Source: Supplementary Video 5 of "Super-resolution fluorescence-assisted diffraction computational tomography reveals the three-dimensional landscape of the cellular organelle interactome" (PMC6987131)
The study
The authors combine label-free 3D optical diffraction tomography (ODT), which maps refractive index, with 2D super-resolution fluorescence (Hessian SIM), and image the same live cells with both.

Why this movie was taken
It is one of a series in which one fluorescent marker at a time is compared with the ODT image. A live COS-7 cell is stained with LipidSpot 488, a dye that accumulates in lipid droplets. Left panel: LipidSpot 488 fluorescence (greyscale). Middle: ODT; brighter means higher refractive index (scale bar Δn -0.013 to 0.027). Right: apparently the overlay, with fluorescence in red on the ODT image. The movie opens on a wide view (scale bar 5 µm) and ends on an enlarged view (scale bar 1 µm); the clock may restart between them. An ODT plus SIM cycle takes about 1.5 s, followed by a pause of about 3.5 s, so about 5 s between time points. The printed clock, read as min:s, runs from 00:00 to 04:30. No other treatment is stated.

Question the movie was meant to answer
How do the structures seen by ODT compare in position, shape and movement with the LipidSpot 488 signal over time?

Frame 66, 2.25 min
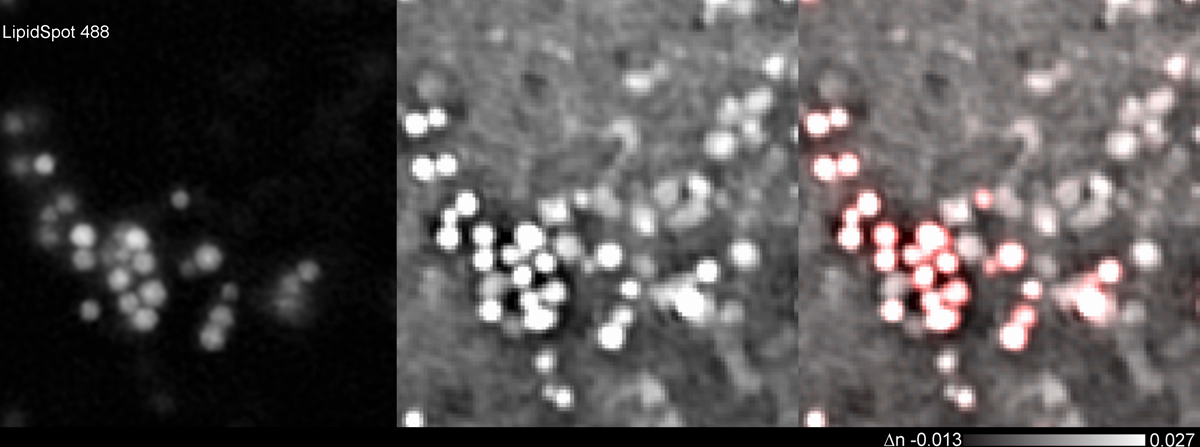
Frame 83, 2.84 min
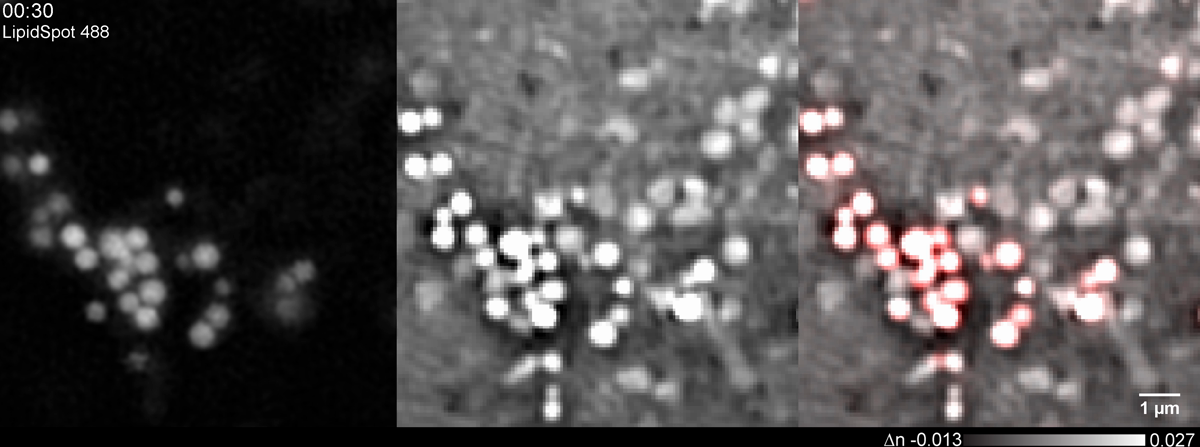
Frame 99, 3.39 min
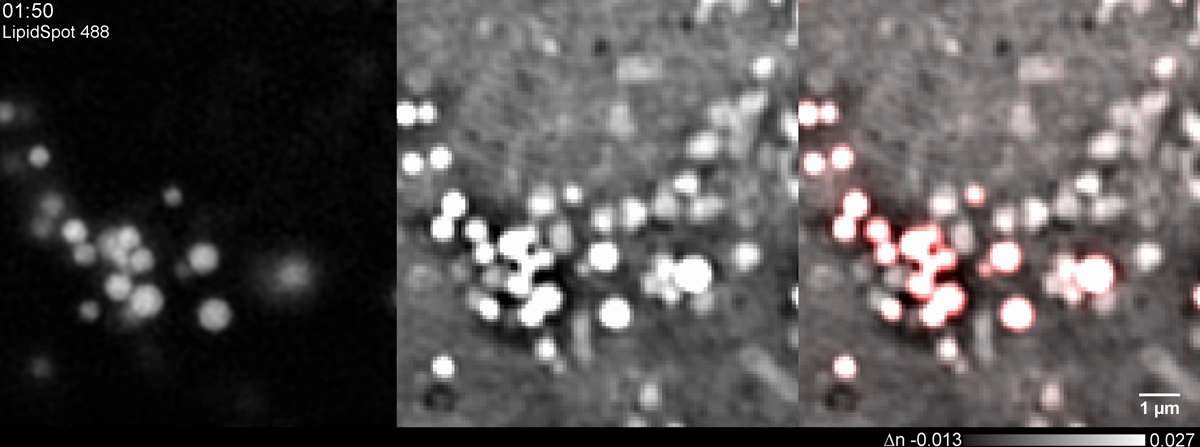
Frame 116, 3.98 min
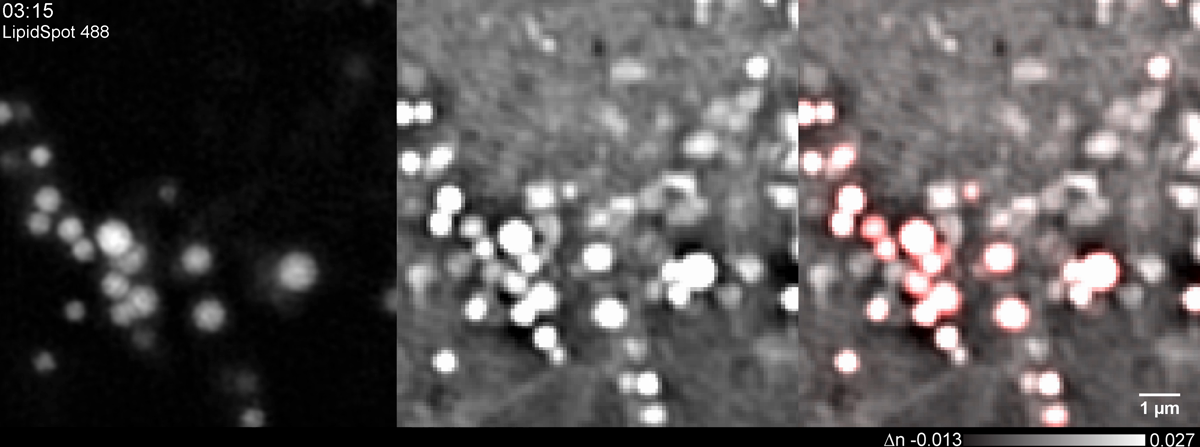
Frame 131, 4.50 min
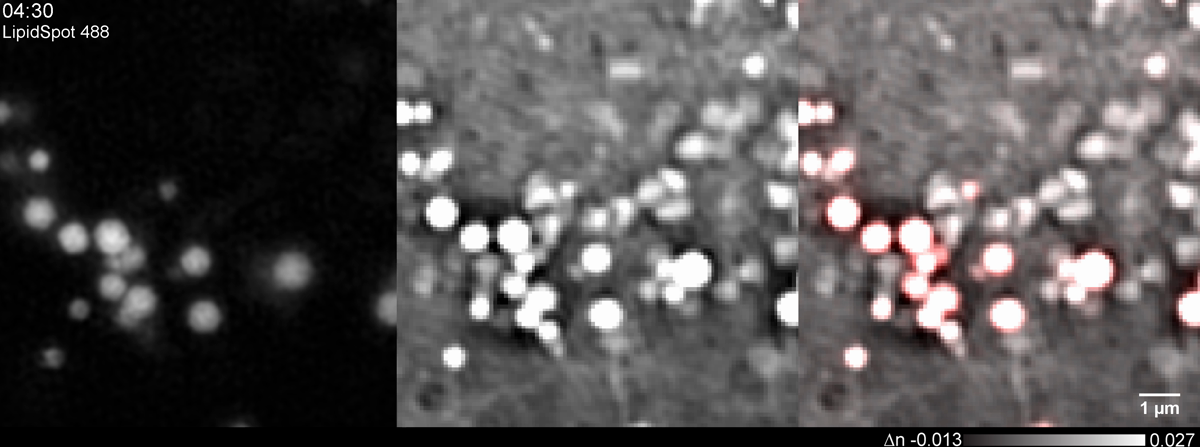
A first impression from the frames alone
Fusions caught between the ODT and fluorescence exposures of one cycle: is joining locked to illumination?. Seen: at 01:40 and again at 03:20 ODT still shows two bodies while LipidSpot shows one round droplet; at 00:40 another fusing pair has a striped LipidSpot image, suggesting change during the SIM exposure. This bounds joining to about a second. Inference: the ODT-plus-SIM window is only about 1.5 s of each 5 s cycle, so if fusions fall in it more often than its share of time, the light itself may trigger monolayer rupture. Two or three events are too few to decide; chance remains possible.

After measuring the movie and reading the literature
No clear sign light times droplet mergers
Fat droplets in this one cell can merge within about a second, and 5 of 14 mergers fell inside the microscope's exposure where about 4 are expected by chance, but four borderline mergers leave it undecided whether the light sets them off.

Whether light sets off these droplet mergers cannot be decided here: the movies hold no raw exposures, dose series or unlit control. What can be said is narrower. In this one COS-7 cell, lipid droplets coalesce often and sometimes within about a second.

The first reader's sightings are correct. At 01:40 the refractive-index image shows a two-body rod 49 px long while the dye image is already a 34 px sphere; at 03:20 the ODT body is a smeared rod beside a round dye image. At 00:40 ODT is unchanged, SIM is striped, and the next frame shows a merged droplet.

The instrument explains the direction. Each cycle takes 240 holograms in 1.22 s, then nine SIM frames in 0.27 s, then pauses 3.51 s. A merger late in the sweep leaves a mixed ODT image and a fused SIM image. That brackets the merger and its rounding to about a second (inference).

To test light-triggering, I collected mergers across the cell and scored how far each ODT event frame resembled the frame before or after. Of 14 usable mergers, 5 were assigned to the exposure window, where 4.2 are expected; one was in SIM, where 0.8 are expected. P is 0.41 and the 95% interval for the share 13-65%. Taken alone, this shows no excess.

The count is fragile. Four mergers assigned to the pause (B, D, E, J) look slightly less complete in their event frame than one frame later. They may have begun early in the sweep, or the droplets may still be settling. Moving all four gives 9 of 14, P 0.008; moving two gives 7 of 14, P 0.09. Assignment was not blind and the ODT display is saturated. Power is 69% if 60% of mergers were in the window, but 15% at 40%. I put immediate triggering at about 0.15.

A slower light effect is also untested. Fourteen mergers in 4.5 minutes is many beside reports that constitutive fusion is rare and that triggered fusion is usually complete within 10 s (PMC3009727). Fusion in laser-bleached areas has already been blamed on the laser (PMC11672300). Yet mergers here do not become more frequent late. Movies with other labels give no usable rate.

The source paper uses this movie only for colocalisation. New here are a few closely bracketed mergers. Raw holograms would settle the four borderline events; varying the 488 nm dose with and without LipidSpot would test cause.

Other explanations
1. Exposure triggers rupture at once. For: A coincides with the SIM exposure; 9 of 14 in the window if all borderline events are moved (P=0.008). Against: only 5 of 14 as assigned; C, G, K and Q look merged before or by that cycle's SIM flash, so that flash is an unlikely cause (the 561 nm sweep and earlier flashes are not excluded). Power of an 8-of-14 criterion is 69% if the true share is 60%, but 15% at 40%. About 0.15.
2. Cumulative light-plus-dye damage raises the rate without cycle locking; compatible with the best explanation. For: 14 mergers in 4.5 min in one cell, when constitutive fusion is reported as rare (PMC3009727); fusion in laser-bleached areas was blamed on the laser (PMC11672300); SIM phototoxicity is in the source paper. Against: no dose control; most detected mergers fall at time points 8-25 of 55, so the rate does not rise late. About 0.3, untested.
3. One-frame offset between channels. Against: 9 of 14 events change in both channels at the same frame. About 0.02.
4. Overlap in z or sliding. Against: C and G end round and stable in both channels. About 0.05 for these, higher for crowded wide-view events (K, P, Q).
5. The stripes at 00:40 show motion, not fusion as such. Likely; the merged droplet in the next frame supports a merger as the motion, but does not fix it inside the SIM exposure.

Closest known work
PMC3009727 (opened, passages; nearest): constitutive droplet fusion rare; drug-triggered fusion complete within one 10 s frame in about 73% of events. Same: rapid merging to a sphere. Differs: drugs, adipocytes, coarser timing.
PMC11672300 (opened, passages): droplet fusion in bleached areas, which its authors attribute to intense laser perturbation. Same: dyed droplets fusing under light. Differs: HeLa, other dyes, local bleaching, no cycle timing.
PMC12692553 (abstract only): cell-free droplet coalescence limited by monolayer fusion.
PMC6987131: source.
Left as new: two or three mergers bracketed to about a second by two sequential channels, and an inconclusive timing count.

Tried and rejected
ODT-only merge detection on Videos 4 and 6 gave 6 and 17 candidates, none a clear stable merger by eye; on the main movie the same detector missed several known mergers, so no control rate is claimed. The SIM detector missed event E, so the census is incomplete. Candidates that were overlap, focus change or movement were dropped. N and R were excluded for poor fits. The wide and enlarged passes were treated as one series (zoom match 0.95 and agreeing event frames). A first reading that the timing count argues firmly against locking was withdrawn after a check.

